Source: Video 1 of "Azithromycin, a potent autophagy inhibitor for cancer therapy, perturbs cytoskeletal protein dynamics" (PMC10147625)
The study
The authors ask how the macrolide antibiotic azithromycin (AZM) acts on autophagy in cultured human cancer cells, looking for proteins it binds and testing its effects on cytoskeletal proteins, lysosomes and tumour growth.

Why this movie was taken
It is the vehicle (DMSO) control for a companion movie of cells given 50 µM AZM. The cells are A549 human lung cancer cells stably expressing AcGFP-tagged keratin-18 (KRT18), an intermediate filament protein; the signal, shown in greyscale, reports where tagged keratin-18 is. Live confocal imaging began 12 h after DMSO was added, with one image every 5 min for 12 h. Four different fields of view are shown one after another, so a jump to different cells is a change of field. The printed clock gives hours of imaging, from 0.000 h in the first frame to 11.920 h in the last; it presumably restarts for each field. No scale bar is visible in the frames supplied.

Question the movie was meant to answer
How is keratin-18 arranged in cells without the drug, and does that arrangement change or move over time, and if so how?

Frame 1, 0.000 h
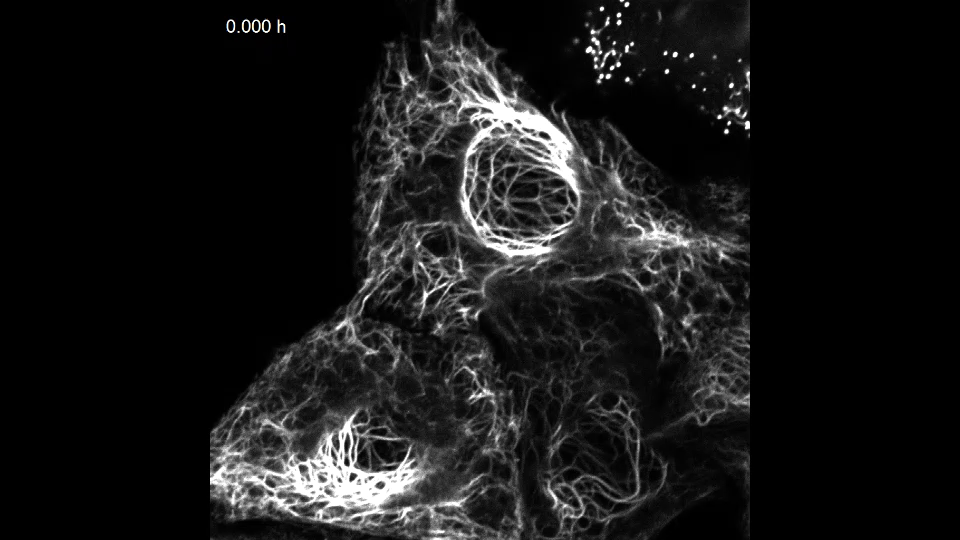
These A549 cells carry keratin-18, which normally pairs with a type II partner, chiefly keratin-8, and assembles into non-polar filaments that resist mechanical strain, position the nucleus and anchor at desmosomes. In other epithelial cells this network constantly turns over: short precursors form near the cell edge, join filaments and drift inward, where they bundle around the nucleus or disassemble, helped by actin and microtubules. This vehicle control sets the baseline for how much the network moves and remodels without azithromycin.

After 12 h in DMSO, most cells hold an extended, connected network. In the uppermost cell, thick AcGFP-keratin-18 bundles ring what is probably the nucleus, with finer strands crossing it like a basket, while a looser mesh reaches the cell margin. The neighbour below concentrates its bundles on one side of the nucleus, and another has long, curved, loosely packed ones, so cage architecture varies even without drug. One cell at the field's edge instead holds keratin mainly as bright dots, some joined by short threads. Those may be keratin granules from a reorganised network, as in mitosis or stress, or aggregates of tagged protein; one frame cannot decide, and it shows that puncta alone do not indicate drug action.

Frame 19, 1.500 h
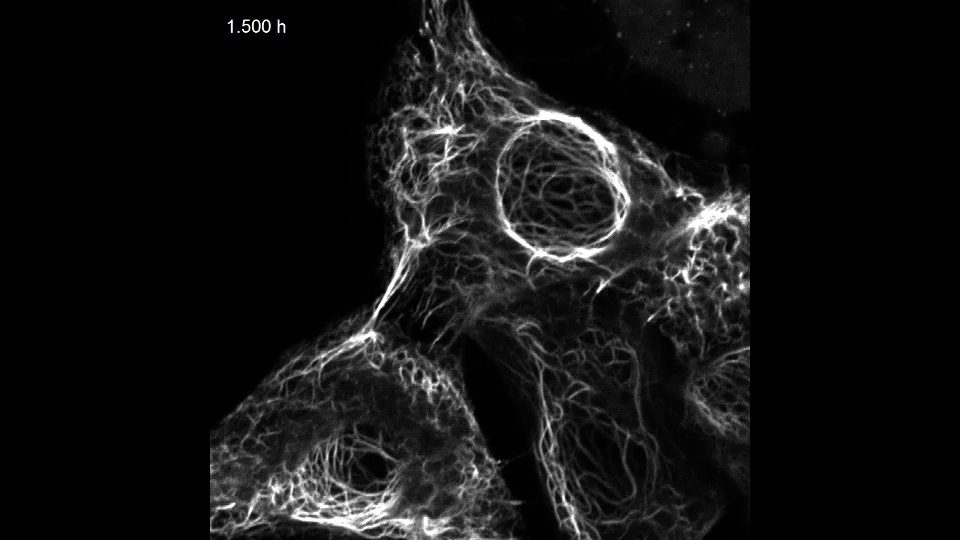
The keratin network is remodelling while the cells partly separate, and the nuclear cage is its most stable part. In the uppermost cell the cage shifts away from the free edge largely as a unit, keeping a recognisable strand pattern for over an hour, while its thick cap compacts into a thinner arc. The peripheral mesh changes faster, with loops and junctions rearranging within 15 minutes, probably through both filament transport and subunit exchange.

As gaps open between neighbours, keratin gathers into a straight, lengthening cable toward the lower-left cell, whose own bundles converge on the same spot. This suggests a surviving, load-bearing contact, probably desmosomal, though no junction marker is shown. The cell beside the new gap also aligns bundles along its freed margin.

In the punctate cell, threads shorten and are nearly gone by 0.33 h while the dots become fewer, rounder and about twice as large, so the remaining filaments are probably collapsing into granules that grow or fuse. Few dots are in view at 0.83 h, many again by 1.25 h; since neighbours stay sharp, this cell is probably moving through the focal plane. Between 1.25 and 1.42 h the dots shrink and vanish, leaving diffuse signal. Dissolution into soluble keratin, as in mitosis, would fit, but that movement could mimic it.

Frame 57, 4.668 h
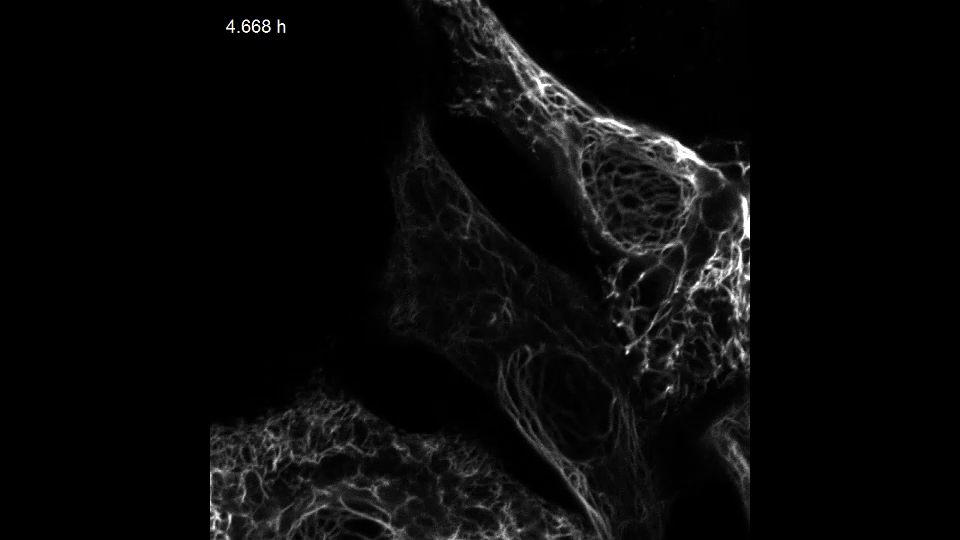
The cells have lost most of their mutual contacts, and their keratin networks are following the new cell shapes. The long cable still spans the gap at 2.25 h, frays into short strands by 2.5 h and is gone by 2.583 h. A second attachment forms before it fails: by 2.25 h keratin in the lower-left cell draws up into a spike farther along its margin, which outlasts the cable by about an hour. The spike blunts by 3.5 h, and by 3.584 h a dense clump lies where it was rooted, dispersing by 3.917 h. This fits a tensioned contact that lets go, recoils and is dismantled within about 20 minutes.

The uppermost cell narrows, fastest from about 2.6 to 3.6 h, drawing its mesh into bundles along its outer margin. Short keratin pieces left along its retracting side then mostly disappear. Its cage survives but turns from round to tapered as its rim thins, probably reshaped by pulling; focus or bleaching may add to the thinning.

The dimmer cell's sparse mesh now occupies vacated ground, by spreading or being uncovered. The formerly punctate cell has faded out without visibly rebuilding filaments, so mitosis remains unproven.

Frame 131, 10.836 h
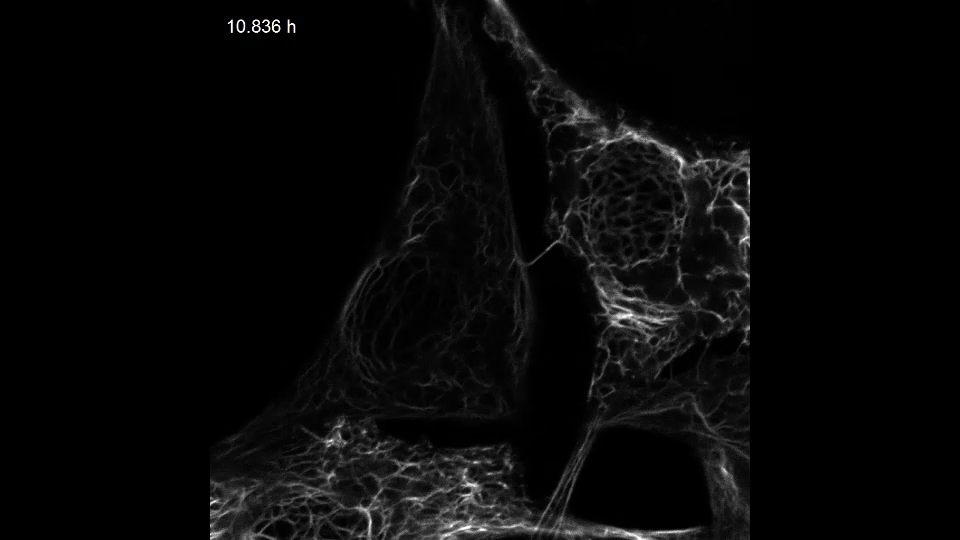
The dimmer cell is migrating into the space between its neighbours, so spreading or uncovering alone, as I suggested earlier, does not explain its position. Its nuclear cage relocates mostly between 5.67 and 6.75 h as the bundled rear withdraws, then the cell settles into a spread triangle. Curved bundles still flank the nucleus, so the network travels and is remodelled without being dismantled.

The uppermost cell's cage goes from tapered to round by about 6.75 h and stays round, with an open polygonal mesh. That supports reversible deformation by uneven pulling. Outside it, a transverse band forms below the nucleus while the surrounding mesh becomes sparser, probably through bundling and turnover, though bleaching may contribute to dimming.

These two cells come close, then separate after 7.75 h. A bent keratin thread between them at 9.84 h is straight by 10.84 h, consistent with a residual contact under tension. Below, a broad keratin-filled extension toward the lower-left cell narrows to a few parallel strands, again suggesting stretching as cells part.

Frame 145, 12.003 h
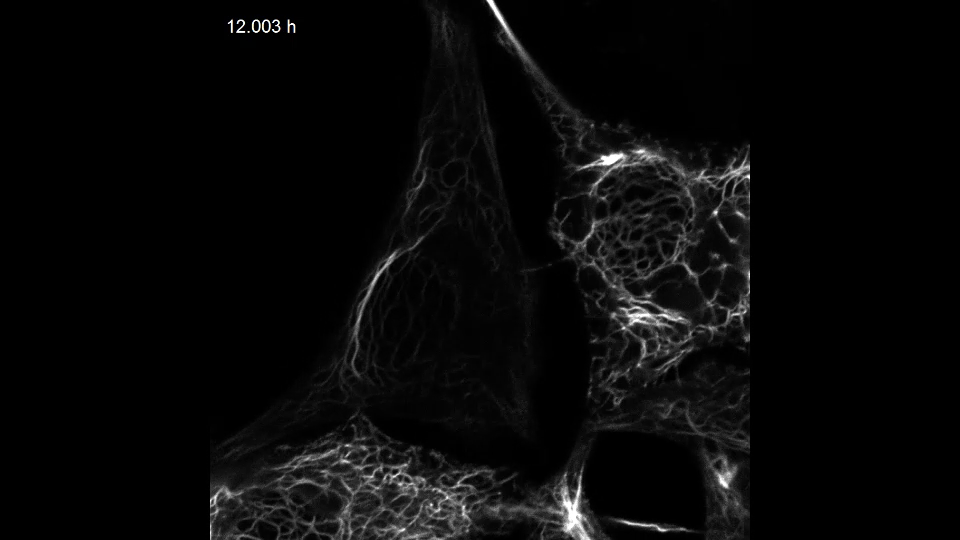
The cells are gathering keratin-18 into fewer, thicker cables along lines of probable tension, while the nuclear cage keeps its form. In the migrating dimmer cell, separate curved bundles on one flank of the nucleus merge into a single thick bundle, mostly between 11.0 and 11.4 h, as strands on the opposite flank fade. Lateral bundling plus disassembly could explain this one-sidedness, though that flank may also be leaving focus.

The uppermost cell's long process loses its side mesh and becomes a straight cable by 12.0 h. A dense keratin clump forms beside its cage within about 5 minutes, by 11.5 h, and persists, while the cage stays round even as individual meshes rearrange. The parallel strands toward the lower-left cell converge on a bright node from 11.25 h, and that cell's margin tapers toward it, suggesting a reinforced, load-bearing site.

The intercellular thread bends and straightens again before becoming faint and broken, so its tension fluctuates rather than rising steadily, as I had implied.

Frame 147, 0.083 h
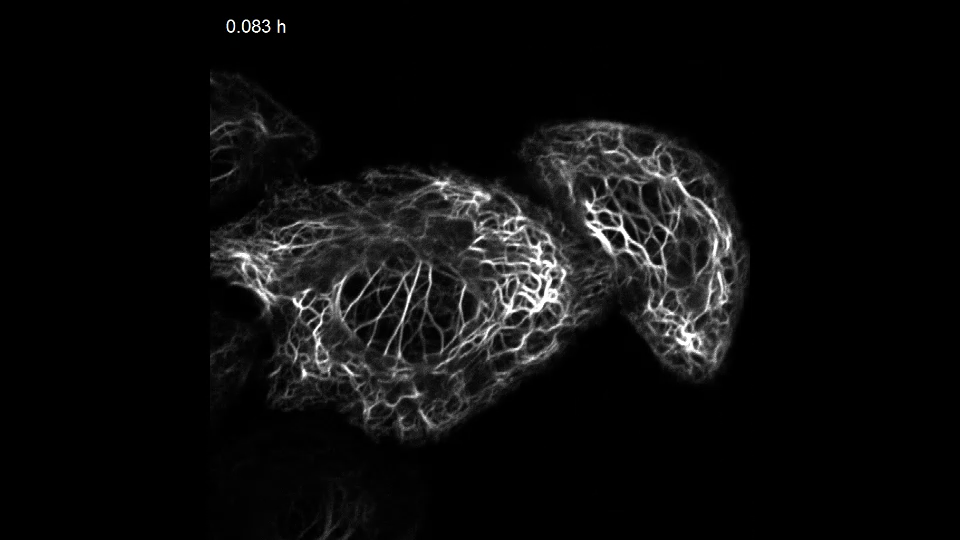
This is a new field of control cells, and the clock has restarted, so nothing here continues from the last group. These A549 cells again hold extended, connected keratin-18 networks, but with a different cage design. In the large central cell, long, nearly straight bundles span an oval region, probably the nucleus, and fan out from one side. Their straightness suggests tension, unlike the polygonal basket seen before. A dense, thick mesh lies between this region and its crescent-shaped neighbour, whose own network is polygonal and thickest on the side facing that cell.

Within five minutes, both cages keep recognisable strand patterns while the cell margins move. The neighbour's upper end draws back, opening a gap where the two cells had met, and they remain close at a narrower zone with fine strands oriented across it. Retraction probably explains this, though a small focus shift could contribute. A stable core with a faster periphery therefore recurs in a second field.

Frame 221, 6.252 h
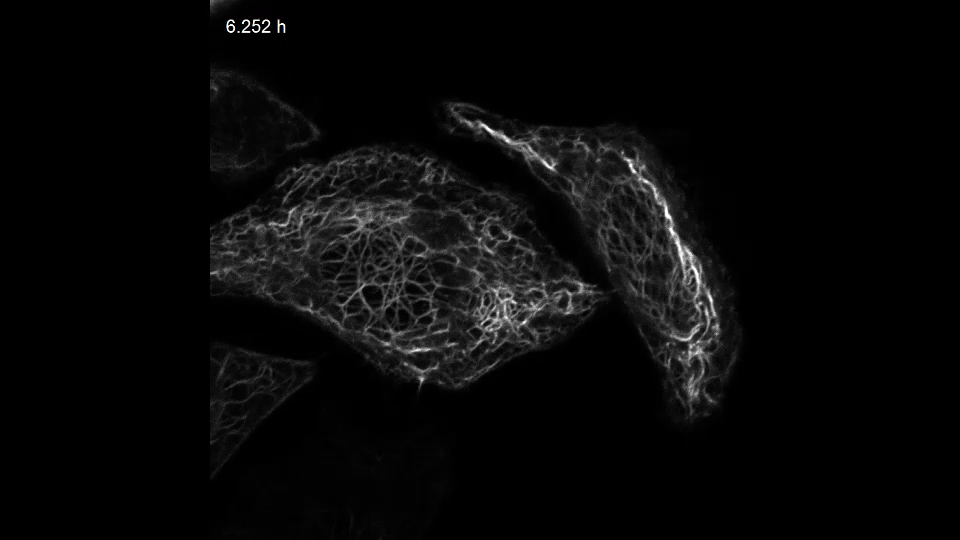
The control cells are rebuilding their nuclear cages as they change shape, so the stable core I described lasts only about an hour. In the central cell, straight bundles still span the nucleus at 1.083 h, then branch and give way to a polygonal basket by 3.167 h, which is finer and denser by 6.252 h. Cage design is therefore a changeable state within one cell, probably set by tension, crosslinking and filament exchange, although a shift in focal height could contribute.

The neighbour extends a pointed process, withdraws it by 3.167 h and extends it again by 4.168 h. Its thick strands facing the contact thin steadily from the first hour and are mostly gone by 1.5 h, while bundles along its opposite flank keep their strength and consolidate into a long cable. Bleaching alone would not explain this redistribution. The central cell tapers toward the neighbour, with strands aligned at a persistent contact that narrows nearly to a point by 6.252 h, consistent with tension at a shrinking adhesion.

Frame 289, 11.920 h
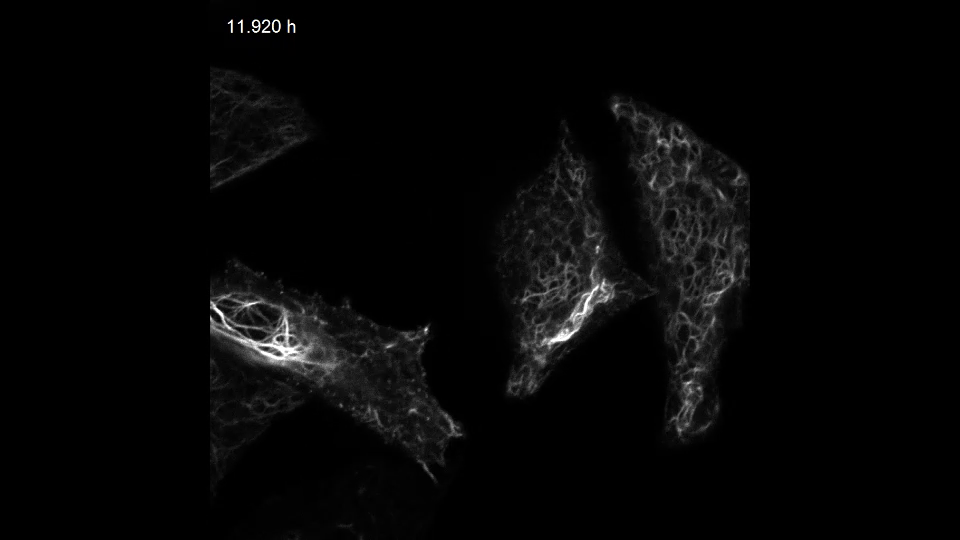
The central cell polarises and migrates toward its neighbour, carrying its keratin network with it. Its pointed contact gives way to a blunt front by 7.169 h, where short, wavy filaments collect. These fuse into a dense band between nucleus and front by 9.086 h, as the cells meet again over a broader zone; the contact I called shrinking is therefore remade. The rear stretches into a long, thin tail that is still extended at 11.17 h and mostly withdrawn by 11.34 h, consistent with sudden release of a rear attachment, while the band condenses into one thick bundle. The polygonal cage travels with the nucleus but is patchy at the end, through remodelling or focus change.

The neighbour withdraws its long process by 9.75 h, and its flank cable then opens into a polygonal mesh, so bundling is reversible.

Another cell enters with splayed bundles at its tip, then spreads a wide front holding mostly specks and short pieces, while thick bundles cage its nucleus. The specks are probably assembling precursors, though fragments of disassembling filaments would look alike.

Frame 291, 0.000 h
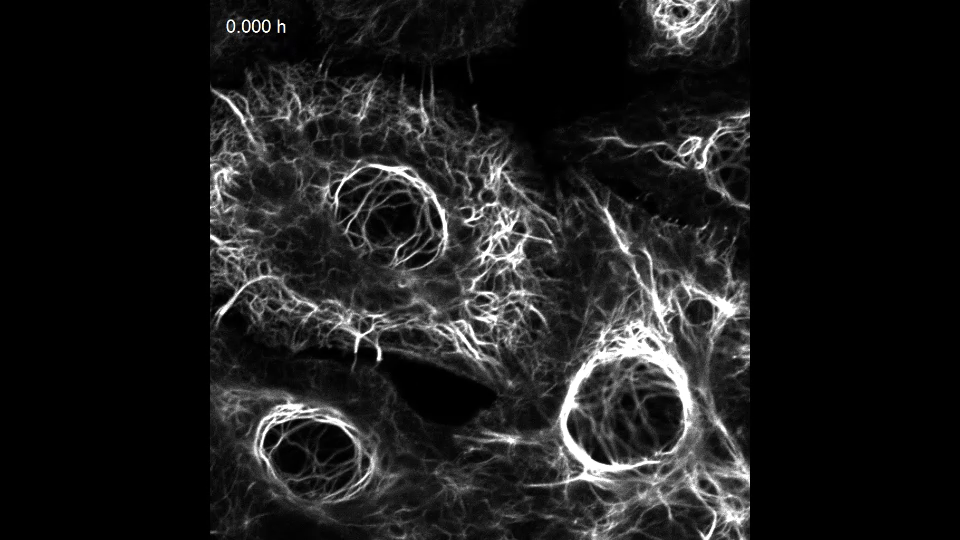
This is a third field of control cells with the clock restarted, and these more crowded A549 cells hold much denser keratin-18 networks. Greater cell contact may favour this, although tagged-protein expression and less bleaching could also make the signal stronger.

Thick bundles ring three probable nuclei, with finer strands crossing inside each ring. The ring is heaviest in the lower-right cell, where a dense cap sits on one side and bundles run outward from points on the rim, so the cage probably passes cytoplasmic tension to the nucleus. Focal height affects how much appears as ring or basket.

The large cell instead separates its cage from a thick, tangled peripheral belt by a zone of sparse mesh. Inward-moving filaments could accumulate there, but one frame cannot show flow. Fine threads from its margin cross the gap toward the cell above, probably at retained contacts or as retraction remnants.

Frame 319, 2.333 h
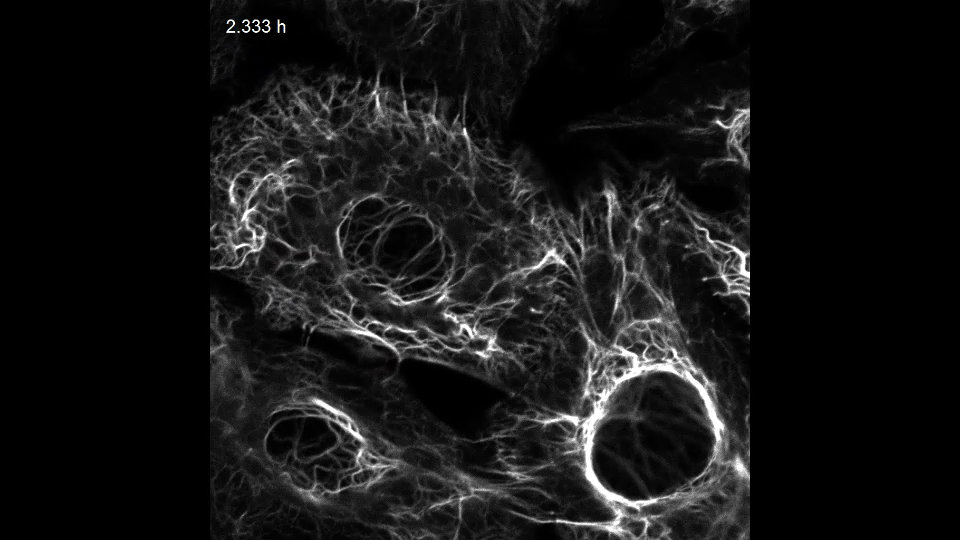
The nuclear cages persist while the keratin around them is redistributed, each cell on its own schedule. In the lower-right cell, the thick rim moves with the nucleus, but its dense cap gives way to long bundles by 0.75 h and then to an open polygonal mesh by 1.917 h. From 1.583 h, strands within the rim converge on a small node, perhaps where filaments are crosslinked over the nucleus, though a focus shift could also change which strands appear.

The large cell loses much of its thick belt facing this neighbour, while mesh fills the once-sparse zone and bundles align along its margin beside the gap. The belt is therefore not a fixed accumulation zone. From about 1.6 h, a bent bundle forms where the two cells meet, consistent with a loaded contact.

The lower-left cage stays oval until 1.917 h, then within 25 min becomes a wavy mesh drawn to a point, with strands continuing from its tip. Sudden one-sided pulling probably explains this better than slow subunit exchange.

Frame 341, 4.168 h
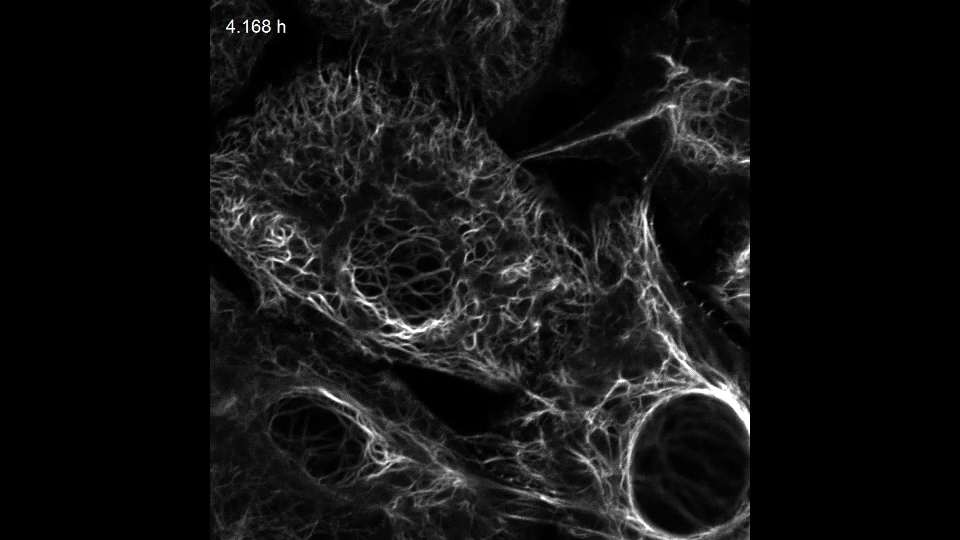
The cells are converting keratin mesh into tension-aligned cables as they pull apart, while the lower-right nuclear cage stays round in motion. As that nucleus moves away from the large cell, its polygonal cap is gone by 2.917 h and a bundle lengthens between the rim and the narrowing process above. Strands on the trailing side spread into a sparse, stretched mesh, and the rim thins there. Towed filaments, rather than new assembly alone, probably explain this.

The upper-right cell's wavy bundle breaks up or coils back by 3.251 h; fine strands then converge on the large cell's margin and become one straight cable by 4.168 h, suggesting a strengthening contact.

The large cell's nucleus shifts toward the gap-facing margin, bundles gather on that side, and its cage becomes a fine mesh. Its bent bundle disperses by about 3.25 h, so the contact load I inferred was at most transient. The lower-left cage stays tapered, suggesting sustained pulling.

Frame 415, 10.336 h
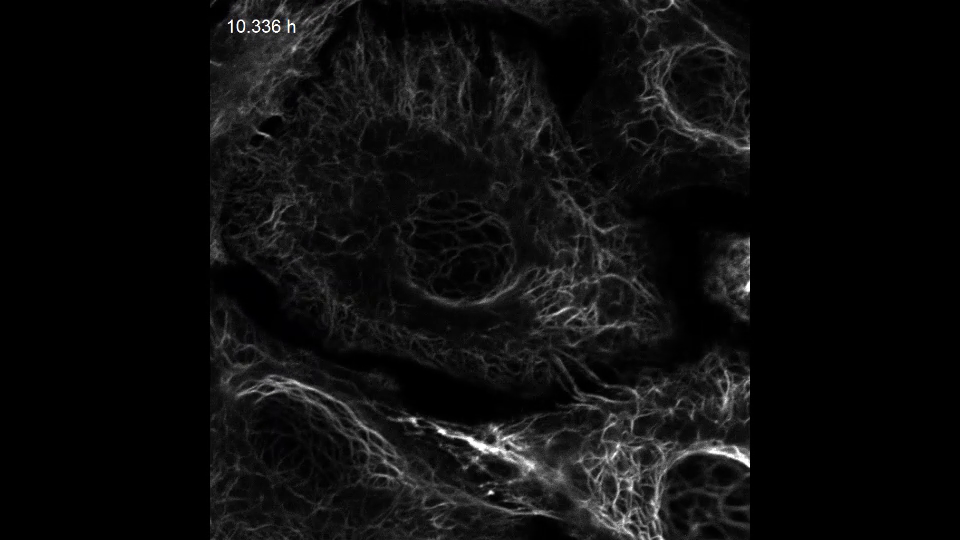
The cells are losing tensioned contacts, and keratin-18 cables that had aligned along them are reverting to mesh. The lower-right cell's cable shortens and kinks into clumps by 5.168 h while its tip stays tethered: from about 5.5 h several fine strands link it to the upper-right cell and are drawn out long and straight by 6.67 h. They are gone by 6.835 h, and the cable collapses into wavy bundles against the nuclear rim, then an open polygonal network by 8.252 h. This order fits loss of anchorage, recoil, then unbundling and filament exchange, while the rim persists throughout.

The upper-right cell's cable to the large cell bends and straightens repeatedly, is a nearly straight thread at 7.335 h and is gone one frame later, leaving short bent fragments and a pointed stub on the large cell. It therefore probably ruptured under load. A thread from the lower-right cell to its right-hand neighbour is still straight at 9.5 h but absent by 9.67 h.

The large cell's thick bundles disperse into finer mesh and its sparse perinuclear zone returns, although bleaching probably adds to its dimming. Its polygonal cage travels with the nucleus. The lower-left cage's pulled tip gives way to a flanking arc that later splays, while a dense streak strengthens beside it after 9.336 h, possibly a newly loaded or collapsing bundle.

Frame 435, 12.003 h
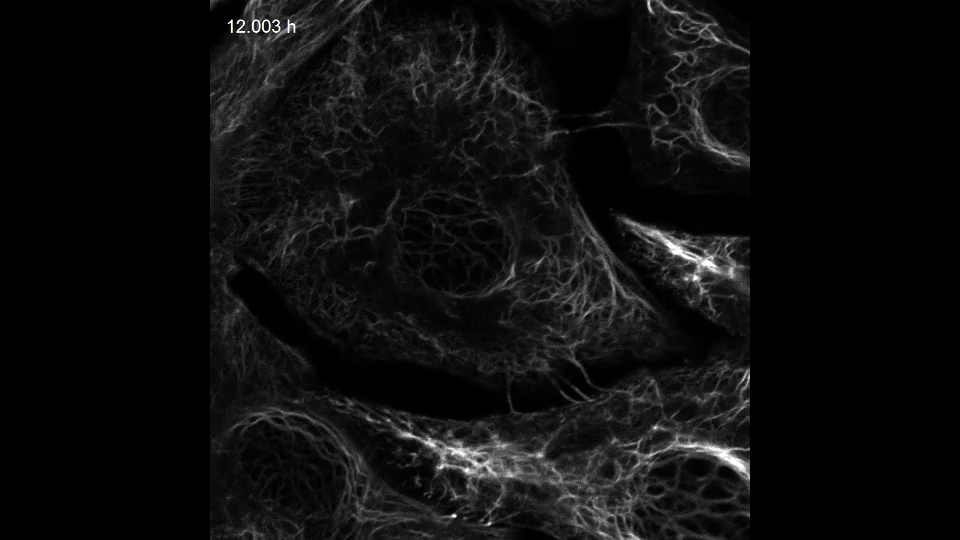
The cells are loading keratin-18 along new margins and contacts again, so the shift from cables to mesh I described is not a one-way trend. As the right-hand cell extends, its compact, bright network opens into splayed filaments by 11.42 h, then a pointed process with bundles converging near its tip by 11.753 h. Over the same interval the large cell's facing margin straightens and its mesh draws into a fan of parallel bundles, probably under tension, though the frames do not show whether the neighbour causes this.

The large cell keeps several strands across the gap to the lower-right cell, and these steepen as their ends shift, suggesting retained anchorage. Thin, straight threads also span toward the upper-right cell as that gap clears, probably drawn out from residual contacts.

The lower-left cage rounds up, its flanking arc wrapping the nucleus by 11.17 h, consistent with released pulling. The adjacent dense streak broadens and frays, favouring unbundling over a newly loaded cable.

